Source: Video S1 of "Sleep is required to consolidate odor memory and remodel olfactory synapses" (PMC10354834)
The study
The authors train adult C. elegans in repeated, spaced cycles with the odor butanone or with control buffer, then examine behaviour, memory and synapses over the following hours.

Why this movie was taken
It belongs to the measurement of movement in single animals after training. Day-one adults are loaded one per well into a WorMotel, a 48-well PDMS chip with agar in the wells, normally smeared with E. coli food. The view shows 8 columns by 6 rows of wells, in greyscale, without fluorescent markers; worms appear bright on dark. The assay can include naive, buffer-trained and butanone-trained worms, but no labels show which wells hold which group. The methods give one image every 3 s; the playback rate, time after training and scale are not given.

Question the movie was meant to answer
How much does each worm move or stay still in its well, and does this differ between wells or change over time?

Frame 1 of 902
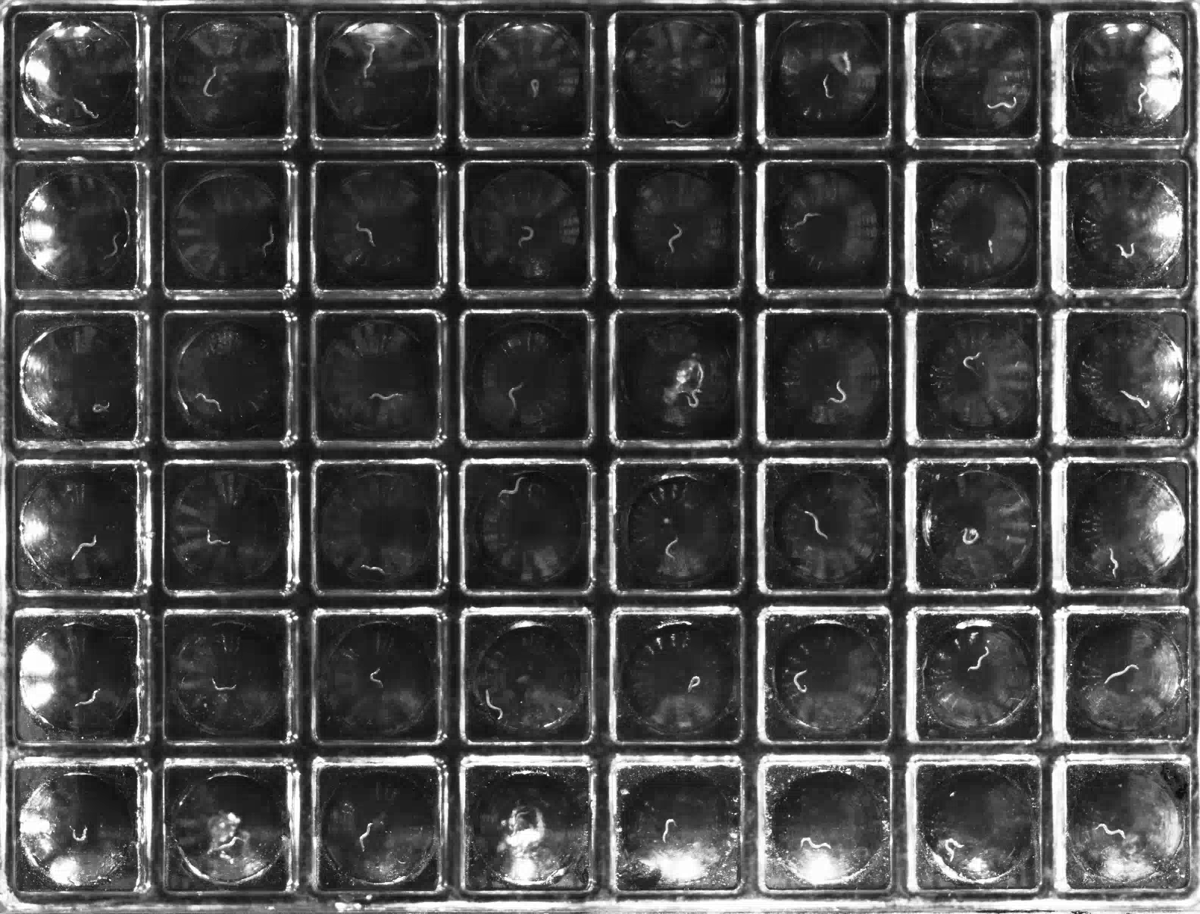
Each well isolates one adult *C. elegans*, so its movement reflects its own nervous system and the agar and food beneath it, without contact with other worms. A crawling worm lies on its side while excitatory cholinergic and inhibitory GABAergic motor neurons alternately contract and relax dorsal and ventral body-wall muscle, sending bends along the body. Interneurons select forward runs, reversals and turns. On food, worms are known to switch between roaming and dwelling, and in sleep, neurons such as RIS can halt locomotion and feeding. Butanone is sensed mainly by the AWC-ON neuron. The experiment asks whether training with it alters how long worms stay still afterward, when the memory may be stabilising.

At this moment nearly all identifiable worms hold smooth S- or C-shaped bends, so their muscles are patterned normally and none is obviously damaged. A few are curled into hooks or loops, including one tight coil in the seventh well of the fourth row; these could be deep turns or resting postures. Posture in a single frame cannot separate sleep from a pause or from crawling, so activity is still unknown. In a few wells, bright agar or food partly hides the worm, making its stillness harder to judge.

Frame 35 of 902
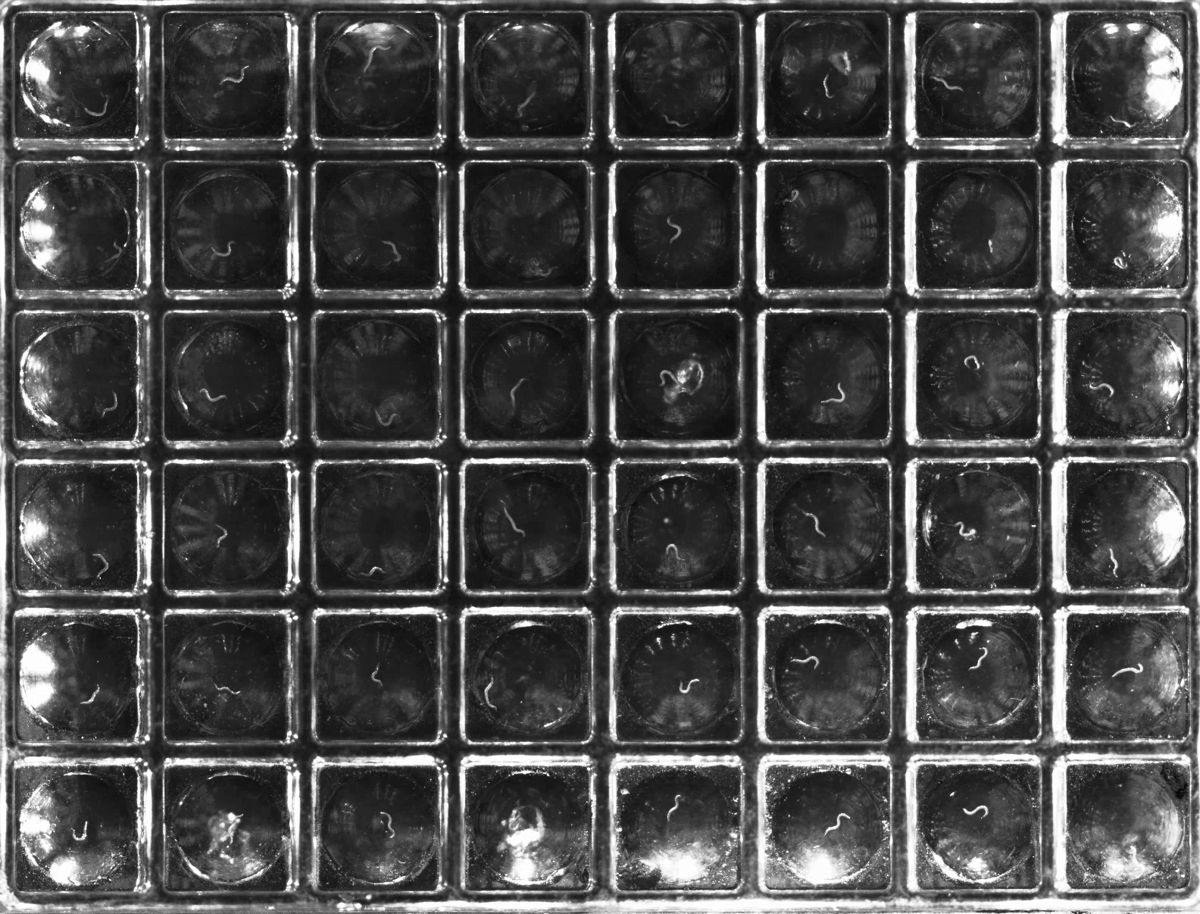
Individual worms are in different locomotor states. Many crawl: the worms in the seventh well of the top row and the eighth of the third row cross much of their wells, and the sixth worm of the fifth row repeatedly changes place and bend shape. In these worms the motor circuit is probably propagating body waves, with command interneurons switching between runs and turns.

Others barely travel. The sixth and eighth worms of the fourth row and the sixth of the top row nearly keep their place and posture. Their neuromuscular output is low, whether from sleep, dwelling or a pause; feeding and arousability, which would help separate these, cannot be seen here. The seventh worm of the second row also stays put, but usually only a short piece of it shows beside a bright mark, so its posture cannot be judged.

The coiled seventh worm of the fourth row stays curled with small changes, then opens late while remaining in place. If frames are 3 s apart, the coil lasts over a minute, too long for an ordinary omega turn. Its opening shows it is still able to move. Without group labels, these differences cannot be tied to training.

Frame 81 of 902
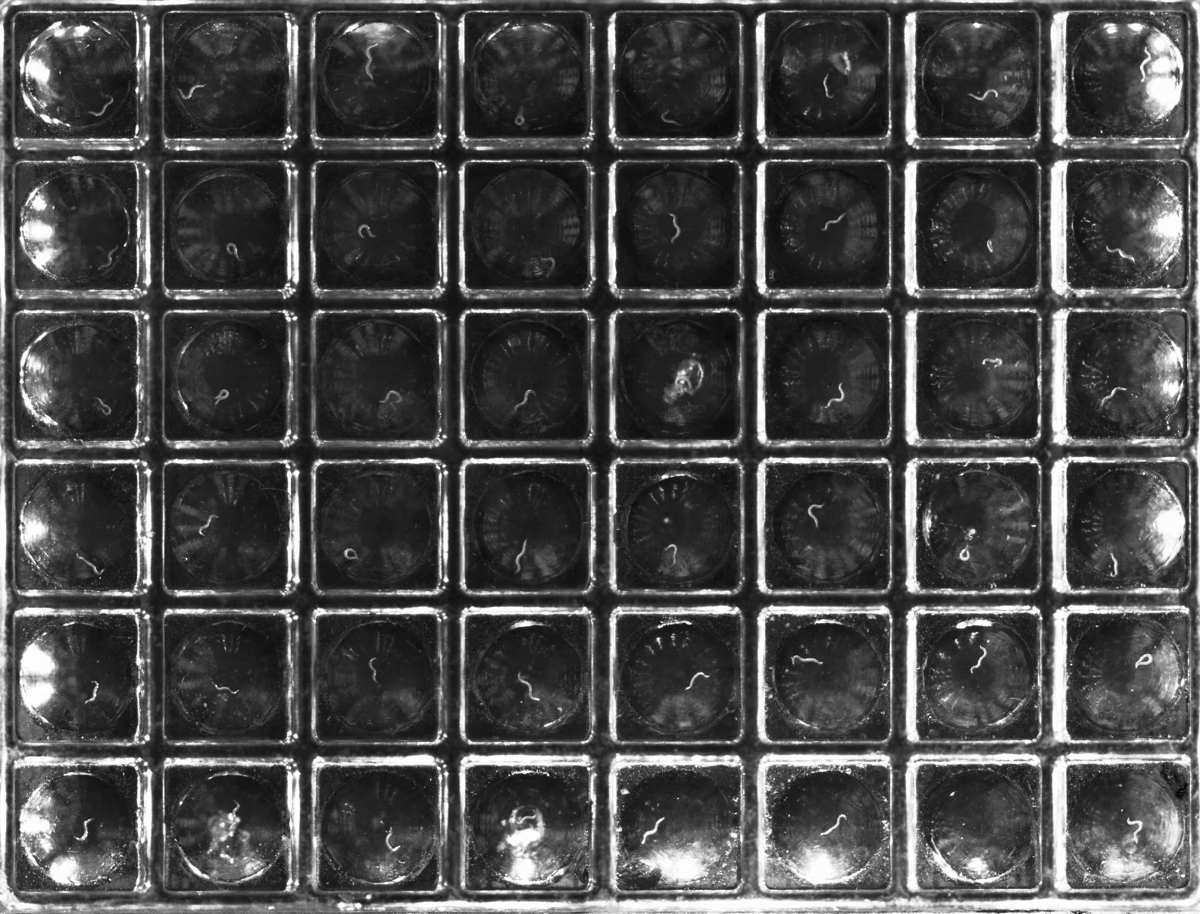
Stillness is proving to be a reversible state. The sixth worm of the fourth row holds almost the same shallow S through most of the interval, then bends into a hook by the end, so its motor circuit had been held at low output and could still drive muscle. What ended the pause is unknown: waking from sleep, leaving a dwell, or an ordinary pause all fit. Its seventh neighbour, earlier coiled, has crawled a short distance away and now loops again.

The seventh worm of the fifth row and the sixth of the top row hardly change, making them the better candidates for sustained quiescence. The sixth worm of the fifth row, earlier described as changing place, now stays put while repeatedly flexing one end; this resembles dwelling more than sleep. By contrast, the eighth worm of the top row and the seventh of the bottom row travel widely, as in roaming.

Several worms are looped at the end. Some are probably turning, but the second worm of the third row appears curled in most views since mid-interval, again outlasting a normal omega turn.

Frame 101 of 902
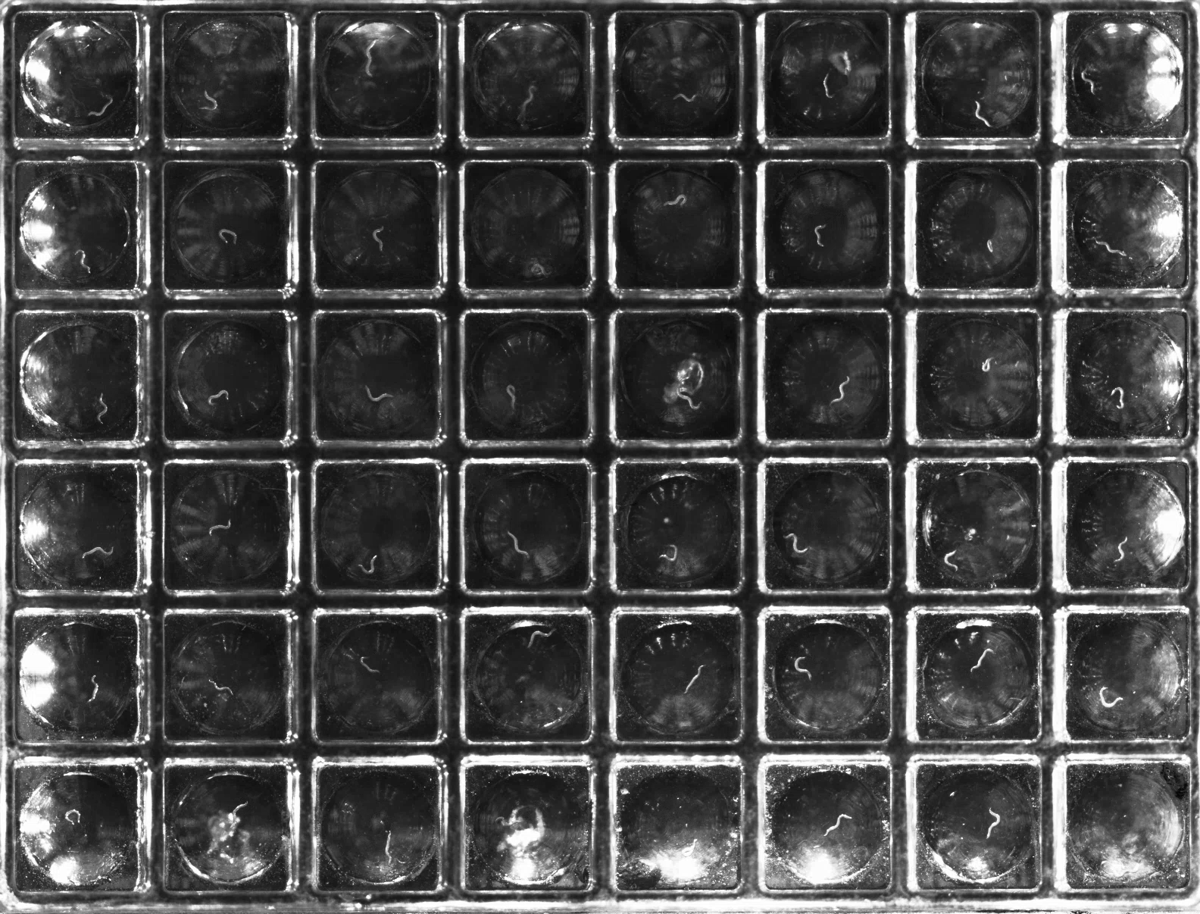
Stillness gives way to a full run-and-turn sequence in the sixth worm of the fourth row. After its long pause it crawls toward the middle of its well, curls into a loop, then opens and runs back past its old resting place. The loop is gone by the next view, so it fits an omega turn, in which deep ventral bending redirects the worm. Its motor circuit is now probably sustaining forward runs rather than producing a brief twitch.

Two other worms reactivate more modestly: the second worm of the third row uncurls with little travel, and the formerly still eighth worm of the fourth row curls, then opens.

The sixth worm of the top row still does not change and remains a strong quiescence candidate. The seventh of the second row stays at its bright mark, where too little of it shows to tell rest from local movement. The seventh worm of the fifth row stays in place but straightens slightly, weakening its case for sleep. Its eighth neighbour and the seventh worm of the bottom row keep travelling, so the wells are not switching state together.

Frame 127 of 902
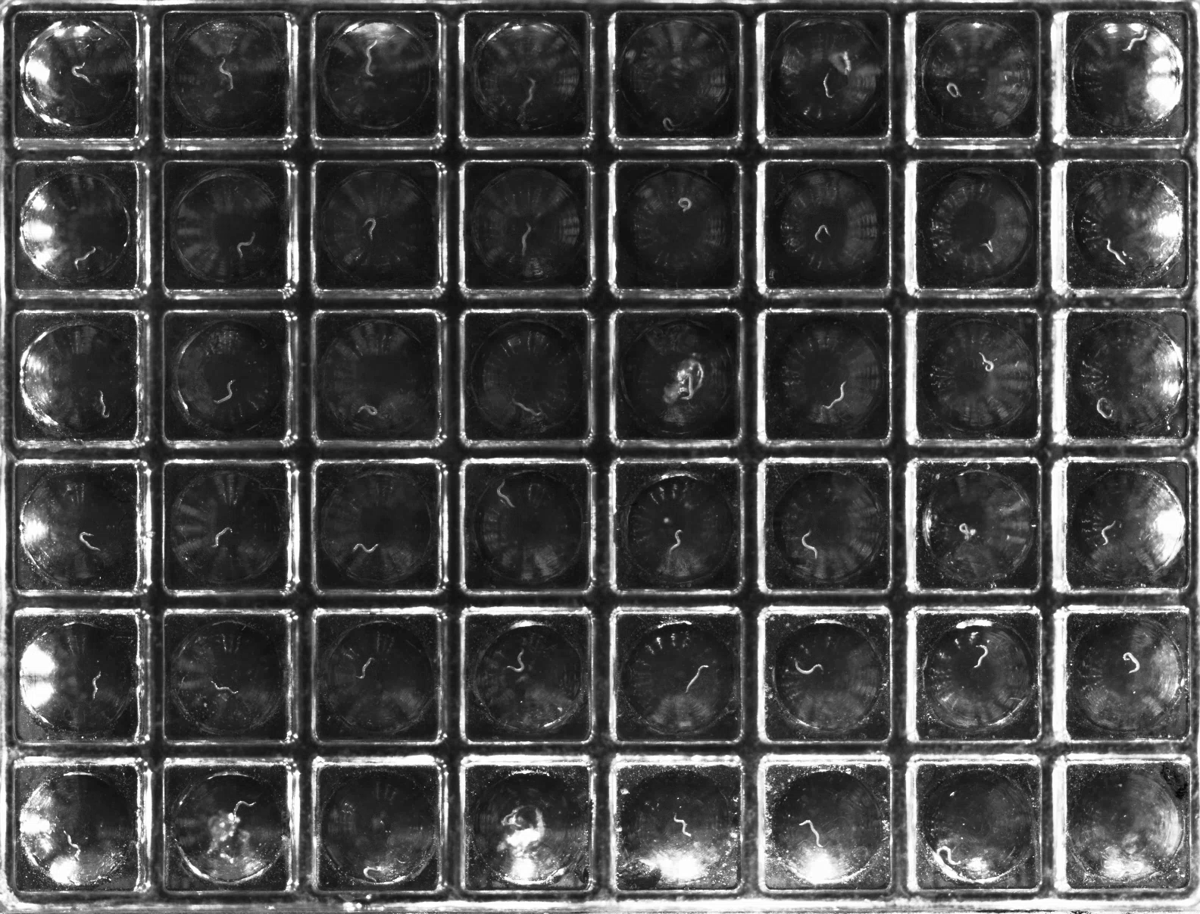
Sustained and brief motor output are now easier to tell apart. The sixth worm of the fourth row, which I had taken to be sustaining runs, bends repeatedly but stays in one part of its well, so its reactivation has become local movement, closer to dwelling. Its seventh neighbour crawls to the bright spot mid-well and curls there; whether the spot is food that holds it is a guess.

The sixth worm of the top row still keeps its place and posture, and so do the third worm of that row and the nearly straight fifth worm of the fifth row. Such sustained quiet fits sleep, though feeding and arousability remain unseen. The seventh worm of the fifth row mainly bends at one end, further weakening its case for sleep.

The eighth worm of the fifth row keeps travelling, looping and reopening before looping again, as expected of runs broken by omega turns. The first and eighth worms of the top row also relocate, so states still differ between wells.

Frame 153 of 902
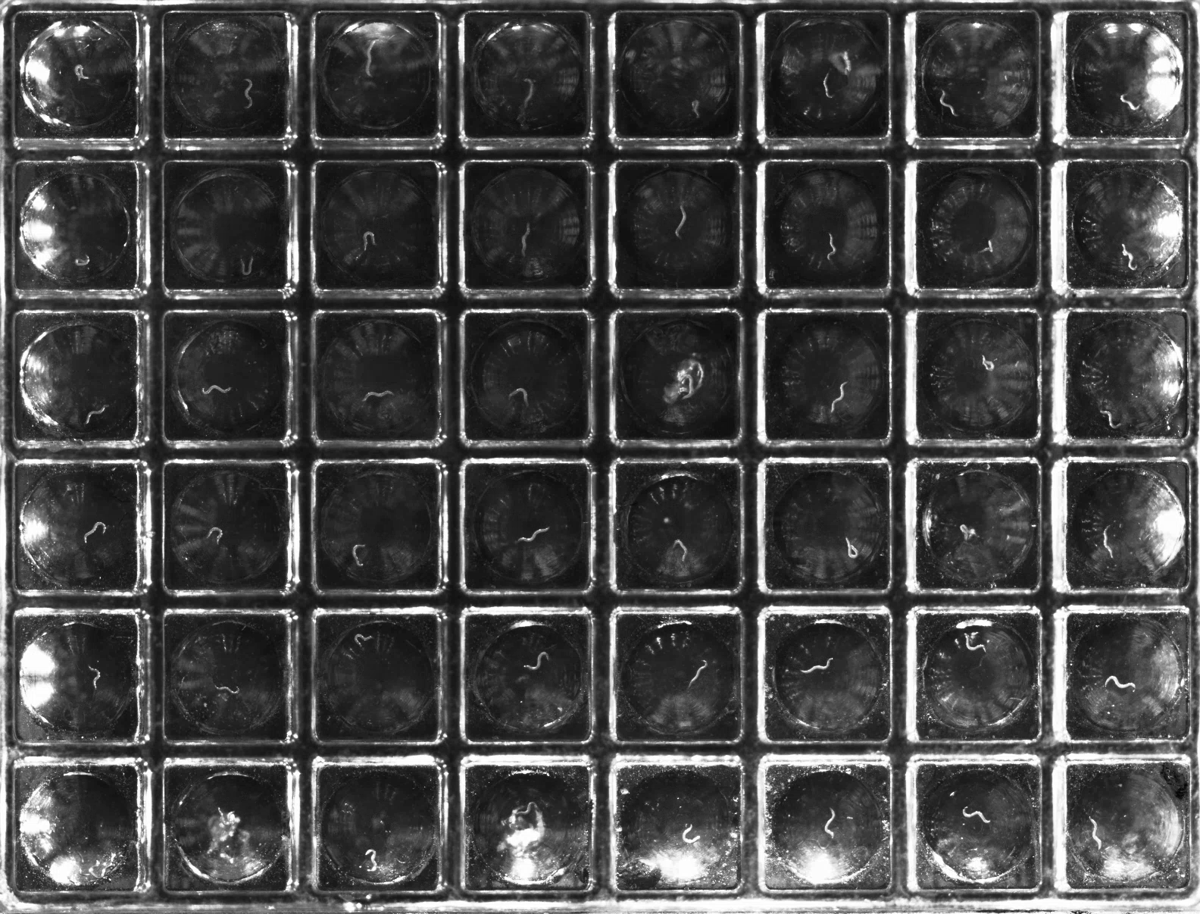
Worms keep moving between local movement, runs and stillness on a scale of tens of seconds, if frames are 3 s apart. The sixth worm of the fourth row, last confined to one part of its well, crawls across to the far side, curls into a loop, opens it and loops again there, so its motor circuit has switched back to a run, probably ending in repeated turns. The fifth worm of the second row goes the other way: it uncurls early, then settles into a shallow S that barely changes. Whether this is a pause or the start of sleep is too early to say.

The third and sixth worms of the top row and the fourth of the second stay almost fixed, so the sixth of the top row remains a strong sleep candidate. The seventh worm of the fourth row stays curled at its bright spot, far longer than an omega turn lasts. The eighth worm of the fifth row keeps roaming, closing and reopening a loop before running on.

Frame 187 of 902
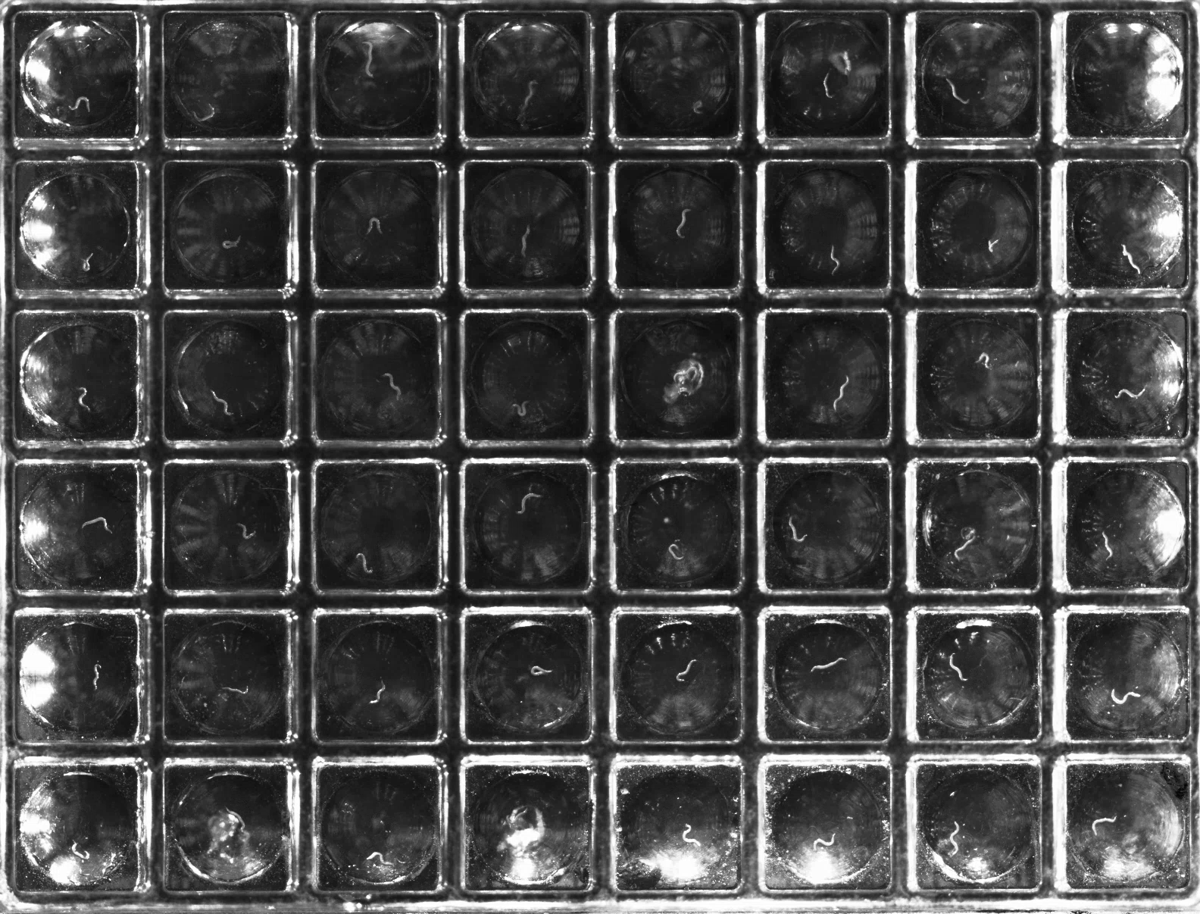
Several resting worms return to movement, showing that their quiet was reversible. The fifth worm of the fifth row, earlier a sleep candidate, holds its nearly straight posture at first, then bends and shifts. Its seventh neighbour, last mainly bending in place, now repeatedly relocates and re-bends, so its motor circuit is producing travel again. The seventh worm of the fourth row stays curled at its bright spot for most of the interval, then uncurls and extends away from it, so it is neither trapped nor paralysed.

The sixth worm of the fourth row opens its loop, runs back across the well, then loops briefly and reopens in one area, going from travel to local movement.

The fifth worm of the second row keeps its shallow S almost unchanged, strengthening the case for sustained quiescence. The third worm of the top row also keeps its place, but it re-bent in the first minutes, so it can move. The sixth of the top row has shown no movement since the start; at roughly nine minutes, if frames are 3 s apart, sleep is possible, but only later movement would exclude injury or death.

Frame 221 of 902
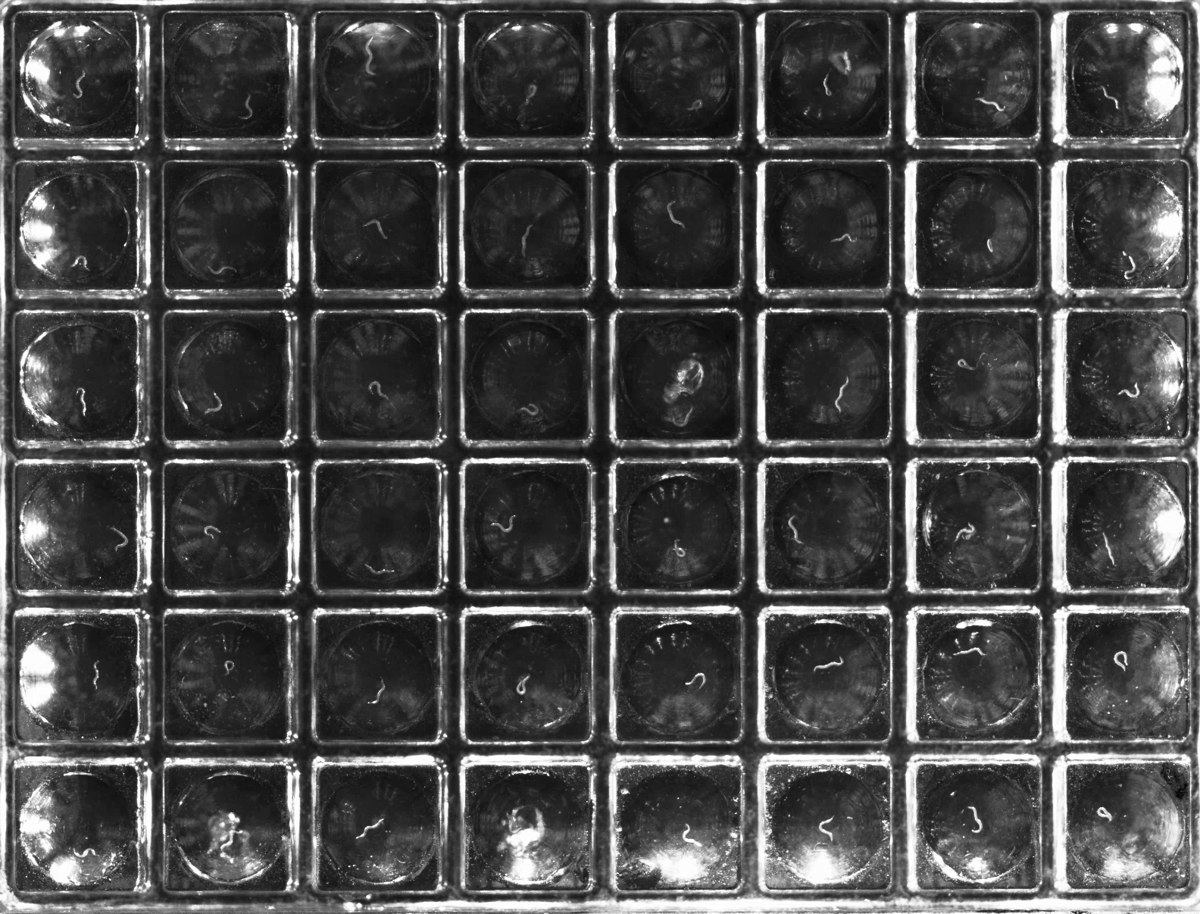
The fifth worm of the second row ends the quiet that I had read as strengthening quiescence: it curls into a loop early on, uncurls facing a new way, then settles slightly farther up its well. Its motor circuit could still drive a deep bend and then return to low output, so brief sleep, dwelling or a pause all fit.

The seventh worm of the fourth row extends away from its bright spot, loops, then reopens and crawls back to it. An omega turn probably redirected it; food could explain the return, but so could chance. The sixth worm of that row, recently running, now stays put with small bends, while the second worm of the top row roams nearly its whole well and the eighth of the fifth row runs between loops.

The sixth worm of the top row, motionless for about ten minutes if frames are 3 s apart, makes its first small bends near the end, so it is alive and its muscles respond. The fourth worm of the second row remains almost fixed, and the third of the top row shifts its bend slightly without travelling.

